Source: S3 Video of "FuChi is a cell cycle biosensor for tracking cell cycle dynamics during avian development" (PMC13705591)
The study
The authors built a three-part fluorescent cell-cycle reporter, H1.0-Fucci(CA)2, put it into chickens through primordial germ cells, and test how it behaves in cultured cells and embryos.

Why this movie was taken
It is part of the testing of the reporter in cells from the transgenic line. These are primary limb bud mesoderm cells from FuChi embryos (stage HH19, ectoderm removed), grown as micromass cultures on glass; no drug treatment is mentioned. Magenta is mCherry on a CDT1 fragment, designed to be degraded by a ubiquitin ligase active in S phase. Green is mVenus on a geminin fragment, designed to be degraded by a ligase active in late mitosis and G1. Cyan is mCerulean on linker histone H1.0, marking chromatin. Overlapping colours give mixed or pale tones. Single panel, confocal z-stacks every 10 min; the printed clock runs from 0 to 1700 min. Scale bar 50 µm. A white circle surrounds one cell in the first frame; its purpose is not stated.

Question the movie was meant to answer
How do the three signals behave over time in individual cells, including around division?

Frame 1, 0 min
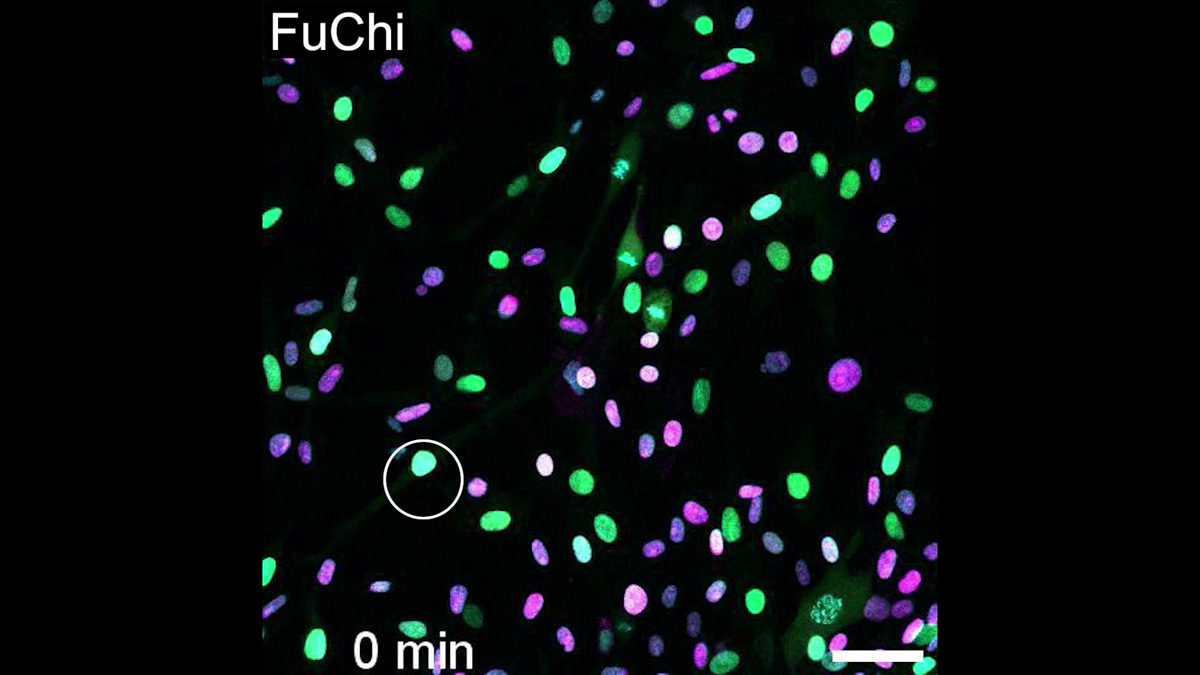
These limb bud mesoderm cells, skeletal progenitors and connective-tissue precursors, are cycling out of step with one another, so one field samples most of the cycle. Two ubiquitin ligases normally take turns. APC/C destroys geminin from late mitosis through G1, letting the CDT1 fragment build up. In related Fucci(CA) reporters, CUL4-DDB1 then clears the CDT1 fragment at S-phase entry while geminin accumulates, and CDT1 returns in G2, so G2 and M cells carry both [PMC7705701]. H1.0 keeps chromatin visible throughout. The movie tests whether single chicken cells follow that order.

Many nuclei now carry CDT1 without obvious geminin, as expected in G1, and many others carry geminin with little CDT1, as in S phase. A few pale nuclei combine strong CDT1 with strong H1.0. Whether they also hold geminin cannot be read, because H1.0 shares its display channel, so late G1, S-phase entry and G2 all remain possible. Several cells are in mitosis: H1.0 marks condensed chromosomes, bar-like as at metaphase in some, while geminin fills the cytoplasm because the nuclear envelope has broken down. Some of these keep tapered processes rather than rounding fully. One large cell holds clumped chromosomes, suggesting prometaphase.

The circled cell has an intact nucleus rich in geminin and H1.0, with little evident CDT1, so it is past G1, probably in S or approaching G2; one frame cannot settle which.

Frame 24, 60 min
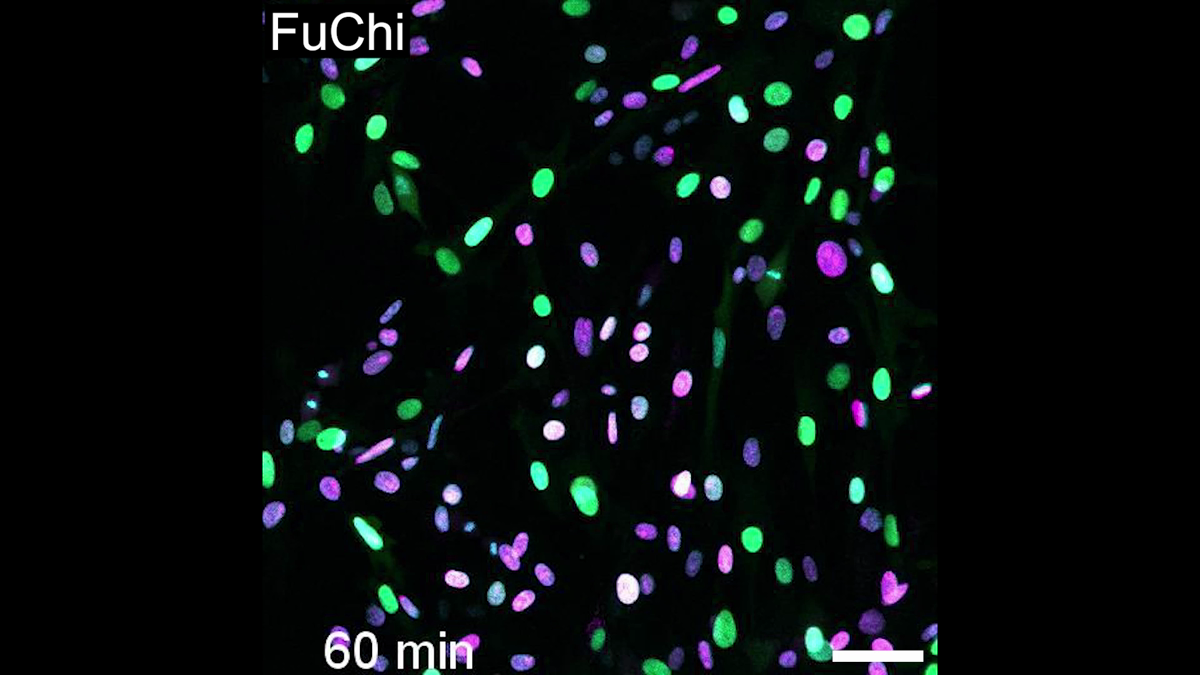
The circled cell has gone through mitosis, which settles my S-or-G2 question: it was in late G2. Its envelope was leaking geminin at 10 min, its chromosomes were aligned at 20, two parallel H1.0 plates had separated by 30, and by 40 the two masses were well apart. From 20 to 40 min geminin in the cell body fell to about a third, while the faint CDT1 signal there did not fall. A CDT1 pool, hard to see beside bright geminin, was therefore present before APC/C acted.

Two other cells show the geminin switch. Both were at metaphase and rich in geminin at 30 min. By 60 min compact, geminin-free pairs of H1.0-marked chromatin lie where they were. Loss this fast implies proteolysis, probably by APC/C, which also triggers chromosome separation. Two nuclei near the circled cell's former position, with H1.0 and CDT1 but no geminin, may be its daughters.

One division looks abnormal. A cell that rounded up with scattered chromosomes at 10 min had split its chromatin into three masses by 20, with geminin nearly gone, and four unequal nuclei lie there by 60. This suggests a multipolar spindle, perhaps from extra centrosomes, with the smallest nucleus probably holding a few stray chromosomes. APC/C evidently still switched on.

The mesoderm cells also migrate, making many lineages uncertain.

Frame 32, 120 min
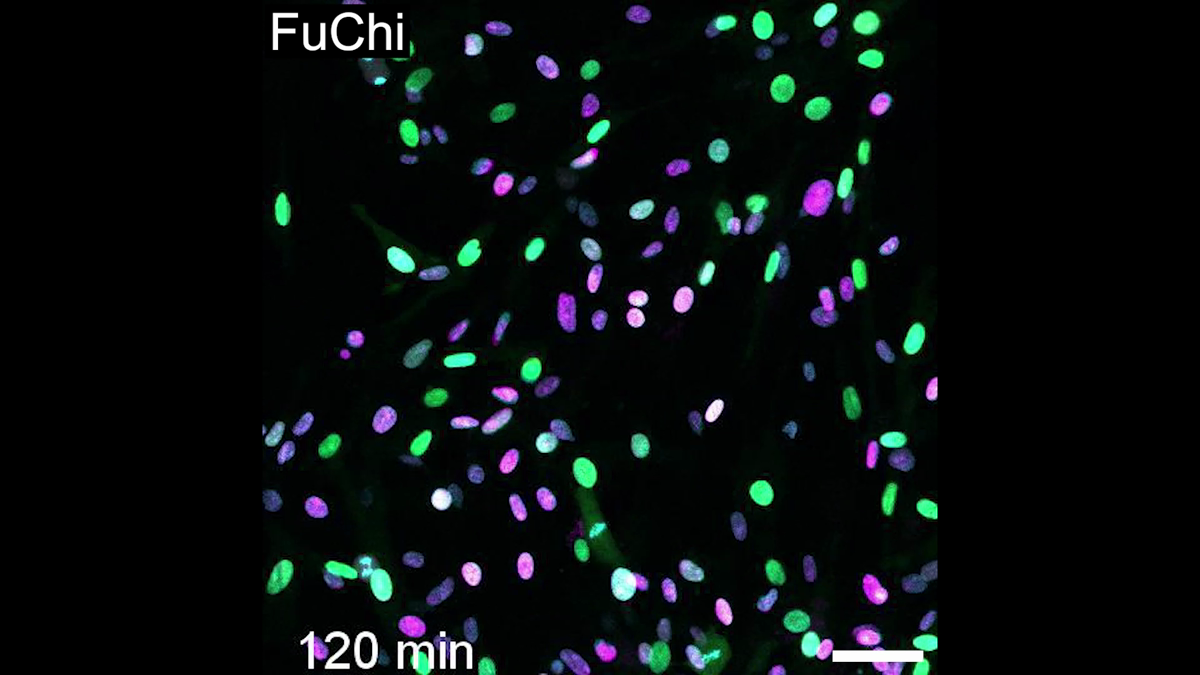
The cells now show both switches of the cycle, including entry into S phase. One large pale nucleus held saturating CDT1 and H1.0 until about 80 min. Its CDT1 then fell across the whole nucleus, slightly later at the thicker centre, to about 70% of the display maximum by 120 min. H1.0 is so bright there that the accompanying geminin rise cannot be timed. Gradual loss fits CUL4-DDB1 destroying the CDT1 fragment as replication starts. A touching pale pair kept its CDT1 throughout, so its stage is open.

At the other switch, two mitotic cells still rich in geminin at 110 min have separating chromatin and little geminin by 120 min, placing most of the loss within about 10 min. The lower of them carried strong CDT1 as well as geminin in a compact, lobed nucleus at 80–90 min, and the CDT1 spread through the rounded cell body at 100. This is direct evidence that CDT1 can be back before division, as designed for G2.

A cell at metaphase at 90 min has apparently become two well-separated H1.0-marked nuclei without geminin, and CDT1 is still faint in them. Elsewhere, a rounded nucleus has become a metaphase plate within 10 min.

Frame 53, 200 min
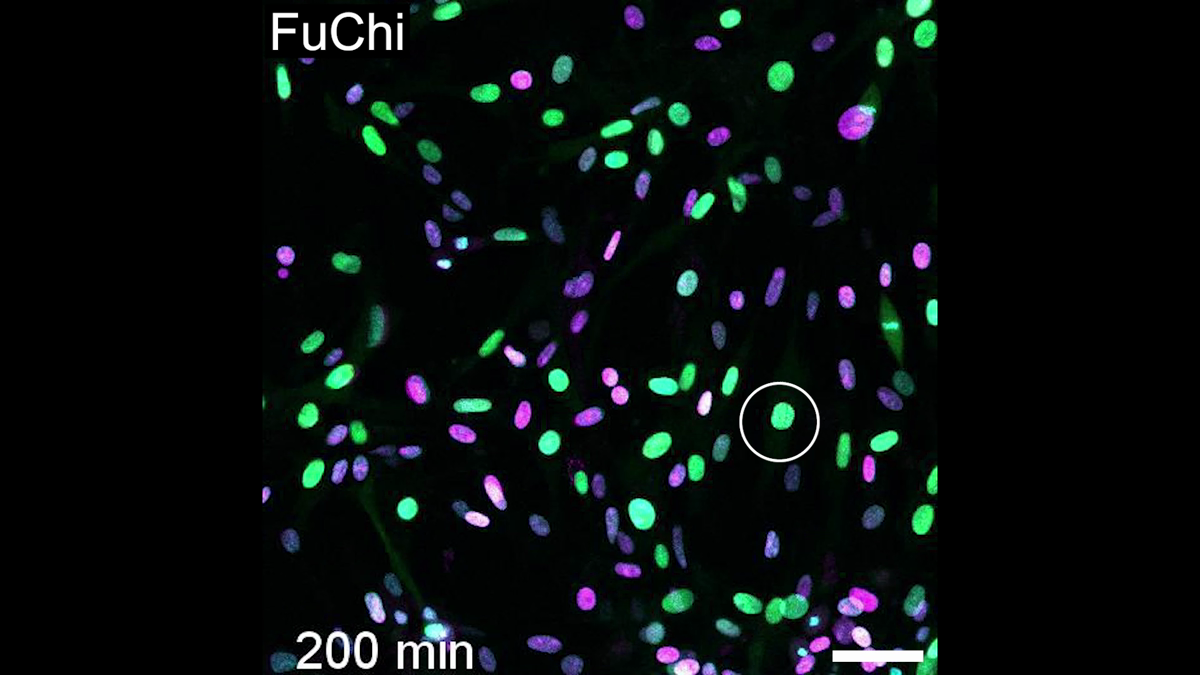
The cells keep running both switches, and S-phase entry is now seen as a gradual handover. A pale nucleus that carried all three signals at 120 min loses CDT1 steadily, looks pale with geminin and H1.0 by 160 min, and is plainly geminin-rich by 200 min; a nearby elongated nucleus follows a similar course. CUL4-DDB1 is probably clearing CDT1 over tens of minutes while geminin accumulates, slower than the roughly 10-minute geminin loss at anaphase. The touching pair still holds CDT1, so its stage stays open.

Division repeats the earlier order. The tapered metaphase cell had two separated chromatin masses without geminin by 140 min. A cell rounded up with cytoplasmic geminin at 160 min has almost certainly become the close pair of compact, geminin-free H1.0 masses now seen. Another cell is at metaphase, still spindle-shaped.

A different cell is now circled. Its nucleus stays intact and geminin-rich from 120 to 200 min, so it is in S or G2, perhaps nearing mitosis.

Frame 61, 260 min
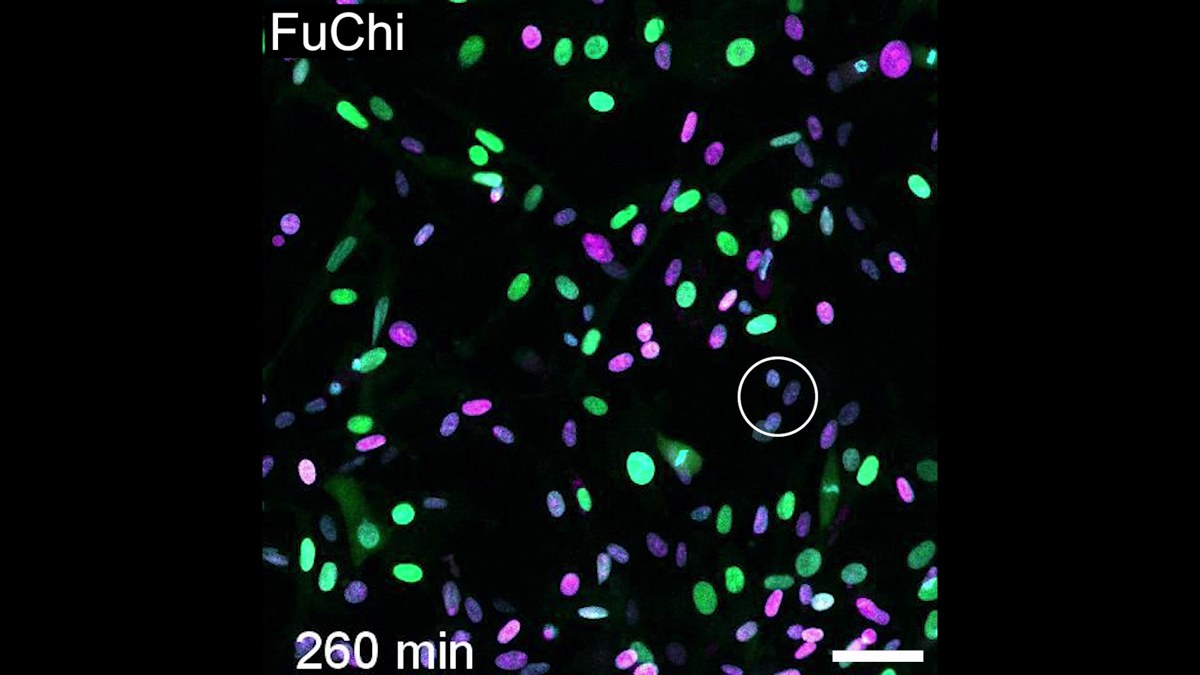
The mesoderm cells now give a nearly complete timed mitosis. The circled cell was in late G2 at 200 min, which settles my S-or-G2 question: by 210 min its nuclear envelope had broken down, leaving geminin through the cytoplasm and H1.0 on a metaphase plate. It still held geminin at 220 min, but by 230 min compact, geminin-free chromatin had replaced it. Probably the spindle checkpoint restrained APC/C until the chromosomes were attached. By 260 min the daughters' chromatin has decondensed and modest CDT1 is already nuclear: the signal per daughter rose by over half between 240 and 250 min, and had nearly doubled by 260. Recovery that quick hints at import of protein left over from the mother cell, alongside new synthesis.

Another cell leaks geminin around a still compact nucleus at 220 min, condenses by 230 and has two geminin-free masses by 250. A large neighbour goes from intact at 240 min to scattered chromosomes, then a plate at 260.

Bright geminin hides any CDT1 in these cells as they enter mitosis, so the expected G2 return is best judged from the cell body once geminin has gone. The touching pair still keeps CDT1.

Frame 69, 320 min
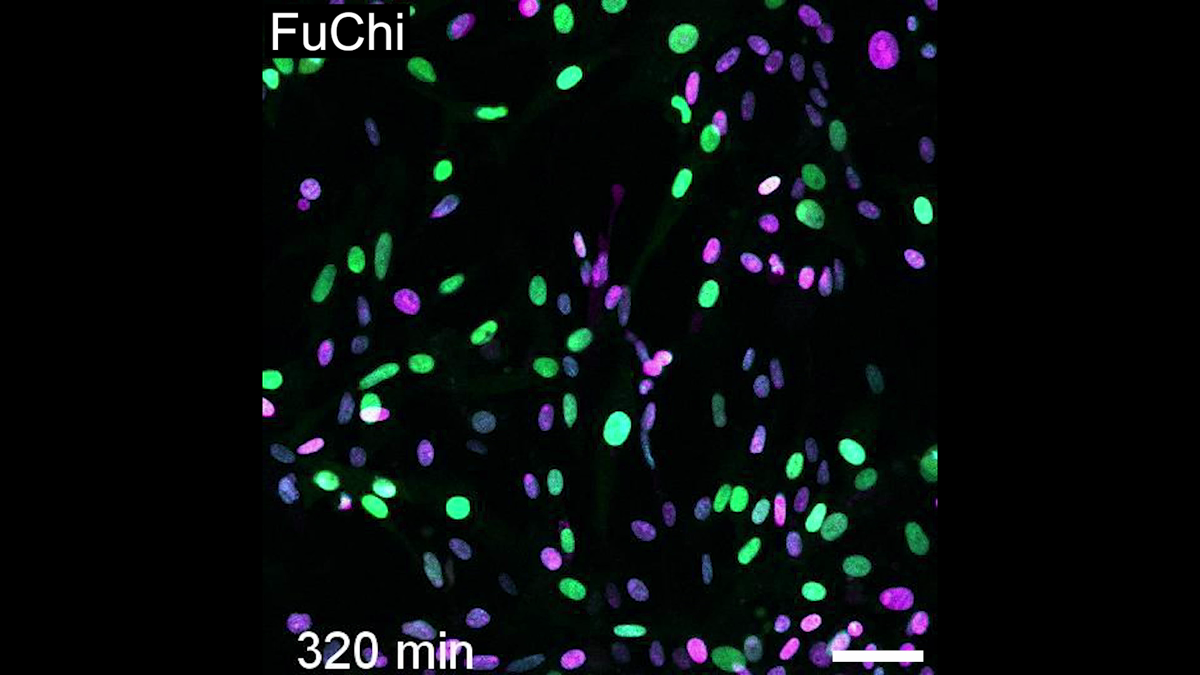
The mesoderm cells have moved from mitotic exit into early G1, and here the second half of the switch can be timed. The large cell at metaphase at 260 min was in anaphase at 270, with two H1.0 masses and only dim geminin. By 280 its daughters' chromatin was compact and geminin-free, with a CDT1 haze around it, and by 290 it had loosened and carried weak CDT1. The spindle-shaped cell also separated two plates as its geminin dimmed at 270, so APC/C probably acts similarly whether or not a cell rounds up.

In the circled daughters, CDT1 relative to H1.0 was already level by about 250 min and changed little through 320, so they became CDT1-marked G1 nuclei within about 20 min of separation. The haze suggests that some CDT1 fragment survives mitosis and re-enters the new nuclei, so early G1 need not wait for synthesis alone.

The large cell's lower daughter is probably the nucleus now drawn out long and thin, as it respreads or migrates past neighbours. Near the circled pair, a dim nucleus gains slight geminin, perhaps entering S phase. The touching pair keeps CDT1, which favours prolonged G1 or arrest over active S phase.

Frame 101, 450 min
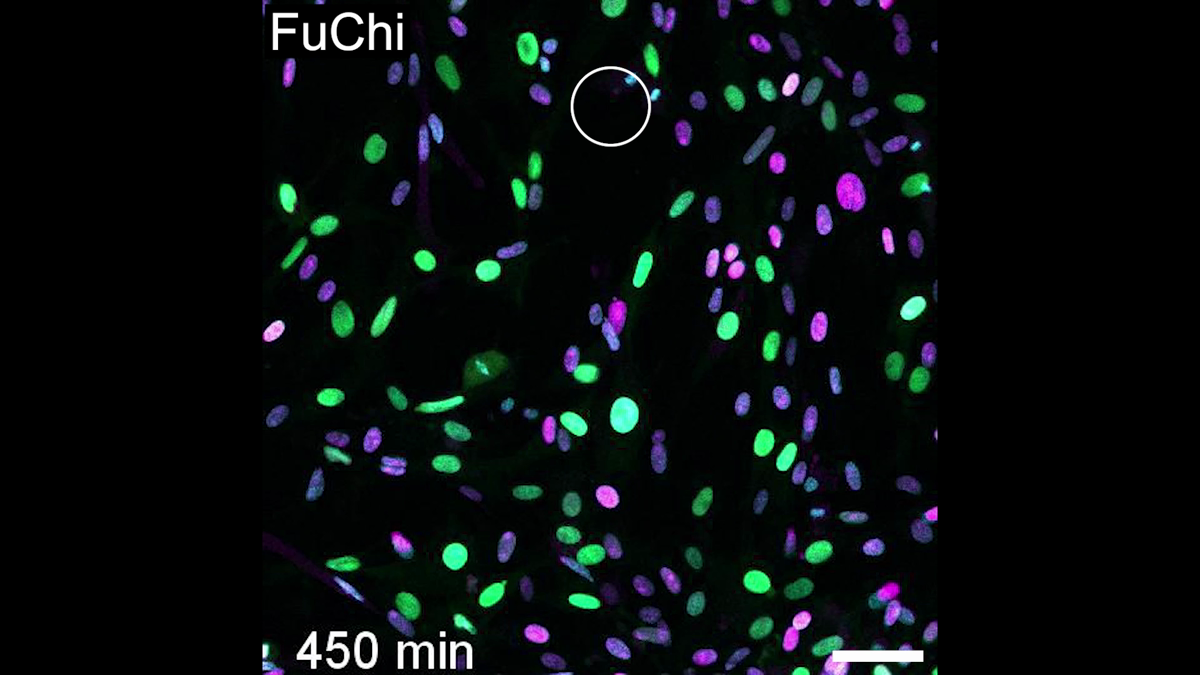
The mesoderm cells keep dividing, and the newly circled cell again went from late G2 to daughters quickly. Its nucleus was intact and rich in geminin and H1.0 at 400 and 410 min. The envelope had broken down by 420, a plate stood in geminin at 430, and two H1.0 masses were apart by 440. By 450 two compact, geminin-free masses at the edge of its former position are its daughters. Envelope breakdown, alignment, anaphase and geminin destruction therefore fit within 40 min, in line with the earlier timed mitosis. Between 430 and 440 min geminin in the cell body roughly halved, while the weak CDT1 signal there held steady, so APC/C spared the CDT1 fragment that had survived into mitosis.

The neighbour was at metaphase at 400 min with long tapered processes, then drew them in by 410 min while still holding geminin. It has probably become the close pair of small H1.0-marked nuclei now lacking geminin. This refines my earlier point: a spindle-shaped metaphase cell can still round up before anaphase, probably through cortical contraction and loss of adhesion.

Elsewhere, one geminin-rich nucleus has probably entered metaphase, its geminin now cytoplasmic, while another beside it has divided into two small, geminin-free nuclei.

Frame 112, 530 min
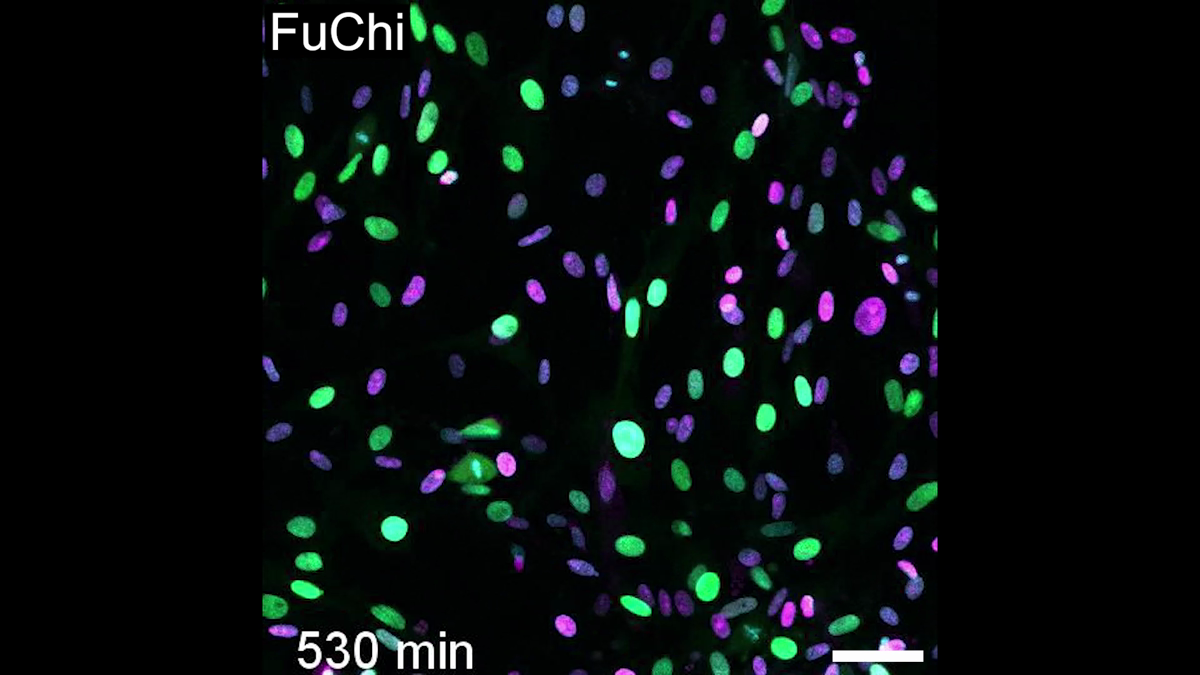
The mesoderm cells keep passing through mitosis independently, and three cells tie geminin loss to chromosome separation. The cell at metaphase at 450 min has two separated H1.0 masses with little geminin by 460, and by 480 these are probably the two loosened nuclei carrying weak CDT1. Destruction therefore takes 10 min at most, while nuclear CDT1 is detectable within about 20. Another cell aligns at 520 min and has geminin-free daughter chromatin by 530. Beside the large CDT1-rich nucleus, a third goes from an intact, compact nucleus with strong CDT1, geminin and H1.0 at 490 to mitosis at 500, a plate at 510 and two masses by 520, again consistent with CDT1 being back in late G2.

A further cell enters mitosis: its bright geminin- and H1.0-rich nucleus is intact at 500 min, geminin fills its tapered cytoplasm by 520, and a metaphase plate has formed by 530. Geminin persists there, as expected while the checkpoint probably restrains APC/C.

One dividing cell shows CDT1-channel granules around its separating chromatin at 480 min. They stay beside both daughter nuclei afterwards, and similar granules sit next to nuclei that are not dividing, so they are probably aggregates or lysosomal reporter rather than a stage signal. The formerly touching pair has kept CDT1 while drifting apart, still favouring long G1 or arrest.

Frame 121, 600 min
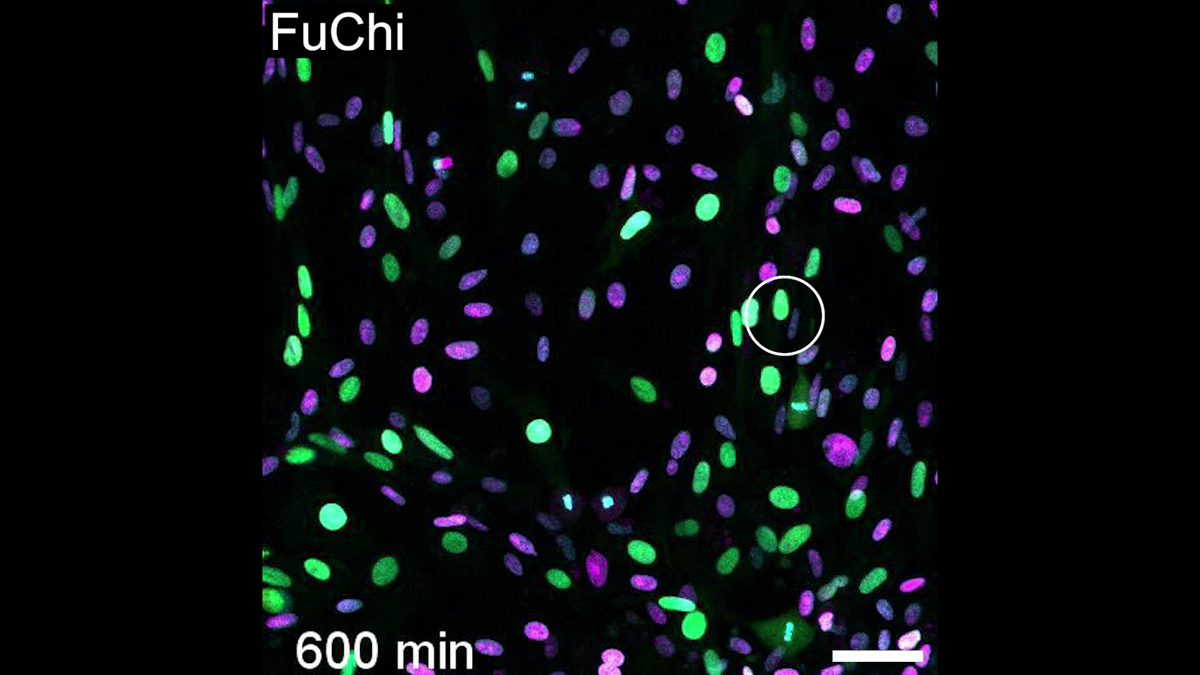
The large cell repeats the sequence clearly, with CDT1 visible once geminin goes. Its nucleus was intact and rich in geminin and H1.0 at 550 min. By 570 min geminin had spread through a tapered cytoplasm around unaligned chromosomes, and by 580 they formed a plate. Now two compact H1.0 masses sit apart without geminin, each in a cell body with a faint CDT1 haze. So early, and outside the chromatin, this is probably CDT1 fragment left from G2, visible once APC/C removes the geminin masking it. The same haze followed geminin loss in earlier dividing cells without dimming alongside geminin, which argues against bleed-through from the geminin channel.

The tapered cell at metaphase at 530 min had dimmer geminin by 540 and compact, geminin-free chromatin by 550, so destruction can be caught midway. Below the newly circled area, another nucleus went from intact at 580 to metaphase by 600, still rich in geminin.

The circled geminin-rich nucleus stays intact throughout, so it is in S or G2.

